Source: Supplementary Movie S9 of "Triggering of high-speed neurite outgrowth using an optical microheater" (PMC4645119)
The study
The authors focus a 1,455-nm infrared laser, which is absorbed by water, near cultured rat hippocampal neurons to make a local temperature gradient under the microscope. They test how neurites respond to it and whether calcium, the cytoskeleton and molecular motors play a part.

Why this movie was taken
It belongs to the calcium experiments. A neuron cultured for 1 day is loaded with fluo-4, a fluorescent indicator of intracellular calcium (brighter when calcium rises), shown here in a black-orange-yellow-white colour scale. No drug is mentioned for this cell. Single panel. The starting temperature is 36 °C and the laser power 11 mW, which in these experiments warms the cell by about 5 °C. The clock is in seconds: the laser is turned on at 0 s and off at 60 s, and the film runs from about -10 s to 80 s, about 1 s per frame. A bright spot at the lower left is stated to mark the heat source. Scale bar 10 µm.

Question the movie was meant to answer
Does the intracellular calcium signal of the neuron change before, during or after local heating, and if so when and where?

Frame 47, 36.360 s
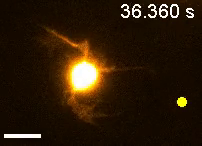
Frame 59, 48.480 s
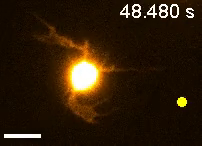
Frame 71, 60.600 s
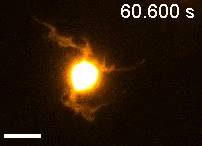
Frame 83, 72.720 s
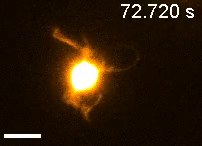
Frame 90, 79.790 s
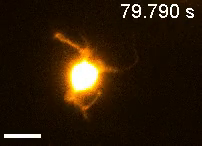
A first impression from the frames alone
The raised calcium signal does not recover in the 20 s after cooling. Seen: the unsaturated glow around the soma stays about 60% above its pre-heating level, and the larger neurites stay at nearly twice their starting signal, with only slight late decline. Established: healthy neurons usually clear cytosolic calcium over seconds, and the direct thermal effect on fluo-4 reverses on cooling. Inference: heating may have switched the cell into a lasting high-calcium state through sustained influx, store-operated entry, or impaired pumping or mitochondrial uptake. Mild heat or light injury is also possible.

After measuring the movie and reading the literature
Calcium signal stays high after heating ends
In this one young nerve cell the calcium-dye signal stays raised for the 20 seconds filmed after the warming laser is switched off, and the paper's own graph already shows this for the same cell for the first 10 of those seconds.

What could not be tested comes first: there is one filmed cell, 20 s of cooling, no reference dye in it, no viability dye and no blocker of any candidate source. The mechanism is open.

What is seen is solid for this cell. The soma is clipped to white, so I measured the unsaturated glow around it in two directions with few neurites. Relative to baseline it is 1.59 just before laser-off and 1.79, 1.80, 1.81 and 1.80 in the four 5-frame blocks afterwards. It does not recover. Whether it still rises is less clear: one sector drifts up, the other slightly down, whereas the paper's soma trace rises to 70 s. The lower neurite's summed signal does fall, but it shrinks while its brightest pixels rise, so that decline is at least partly retraction.

Fluo-4 dims when warm, so an instant step up on cooling is expected. The paper's trace shows one of about 4-5%. My halo step is nearer 13%, larger than my laser-on dip, so the halo is not a perfect stand-in for the soma. Neither step explains an elevation near 80%. Unheated neurons stay flat (n = 20), BAPTA-loaded heated cells do not rise (n = 19), and the EGTA-AM mean returns to about baseline on cooling. Two heated movies with other labels show no gain after cooling (0 of 2). Calcium is the best reading.

The paper already plots it. Fig. 3b follows this cell in red to 70 s. Among the traces I can separate it is the only one clearly still rising at the end, and the control mean turns down, so this cell does not stand for the group.

Is clearance abnormal? In the same laboratory's KCl test on 1-day neurons, all 9 cells begin to fall as soon as KCl stops. That favours continued entry or impaired clearance over ordinary slow clearance here, but the stimulus and temperature history differ. Another heated control that jumped mid-heating falls steeply after cooling, which speaks against a general switch. Injury remains possible.

Persistence after infrared heating is known: sensory neurons take 10 s to over 10 min to decay, with 9 of 84 irreversible and read as damage; cortical neurons retain elevated calcium after stimulation; HEK cells show sustained calcium after re-cooling.

Verdict: observation confirmed in one cell, 'lasting state' unproven, already plotted in the source, and of a known kind.

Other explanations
1. Thermal un-dimming of fluo-4 alone: explains a few percent of the step, not +80% at baseline temperature. Under 5% as whole cause.
2. Focus or shape change: adds to neurite brightness and perhaps the halo, and may explain why my step is larger than the paper's. Against: the paper's ROI avoids moving neurites and shows the same persistence; stable centroid; BAPTA cells flat. About 7% as main cause.
3. Phototoxicity from imaging: unheated controls flat for 80 s (n = 20). About 3%.
4. Mild heat injury or loss of calcium control in this cell: not excluded, about 20-25%. Irreversible rises in 9 of 84 DRG neurons were read as damage. Against: no obvious blebbing or dye loss at this resolution, neurites still moving; no viability dye.
5. ER release triggered by re-cooling (HeLa, WI-38, HEK): for, signal steps up at cooling; against, much of the elevation precedes cooling and no separate peak is seen. About 15% as a contribution.
6. Mitochondrial uptake limit: ruthenium red cells rise further, and about 4 of the 5 strongest are still rising at 70 s (read); but the drug has other targets and this cell had none. Untested.

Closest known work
NEAREST: the source itself, PMC4645119 (opened): same cell plotted to 70 s. Left as new: 10 further seconds of one cell.
PMC13481085 (opened): primary rat cortical neurons, 1470 nm laser; 'both reactive and damaged cells retained elevated intracellular calcium levels following stimulation', correlated with the rise during it. Same: infrared heat, persistent calcium in central neurons. Differs: pulse trains, 14-28 days in culture, far larger rises (32-37 C at the doses quoted), published 2026.
PMC9393153 (opened): rat DRG neurons, 1475 nm; calcium outlasts heat by 10 s to 10 min; irreversible rises in 9 of 84 read as damage. Differs: nociceptors, short strong pulses.
PMC9371657 (opened): HEK293 with RyR1; sustained calcium after re-cooling, and cites the same in HeLa and WI-38. Differs: 2 s pulses, ER source.
PMC11082174 (opened): infrared heating in PC12 cells; no post-heating calcium passage found.
PMC10455170 (abstract only): mitochondrial uncoupler gives sustained calcium in hippocampal neurons, no heat.
PMC5381754: not available.

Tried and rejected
First halo measure took the clock and scale bar into the centroid, so was off-centre; redone. Soma core unusable (saturated). Neurite box sums not accepted as calcium measures. An exact count of rising and falling traces in Fig. 3b was tried at high zoom and is not possible: fewer than 24 traces can be separated. An earlier statement that most controls drift down is therefore narrowed, and a suggestion that this cell might be the Fmax/F0 2.3 outlier is withdrawn: its trace gives only about 1.5-1.7. Searches found nothing closer than the papers listed.

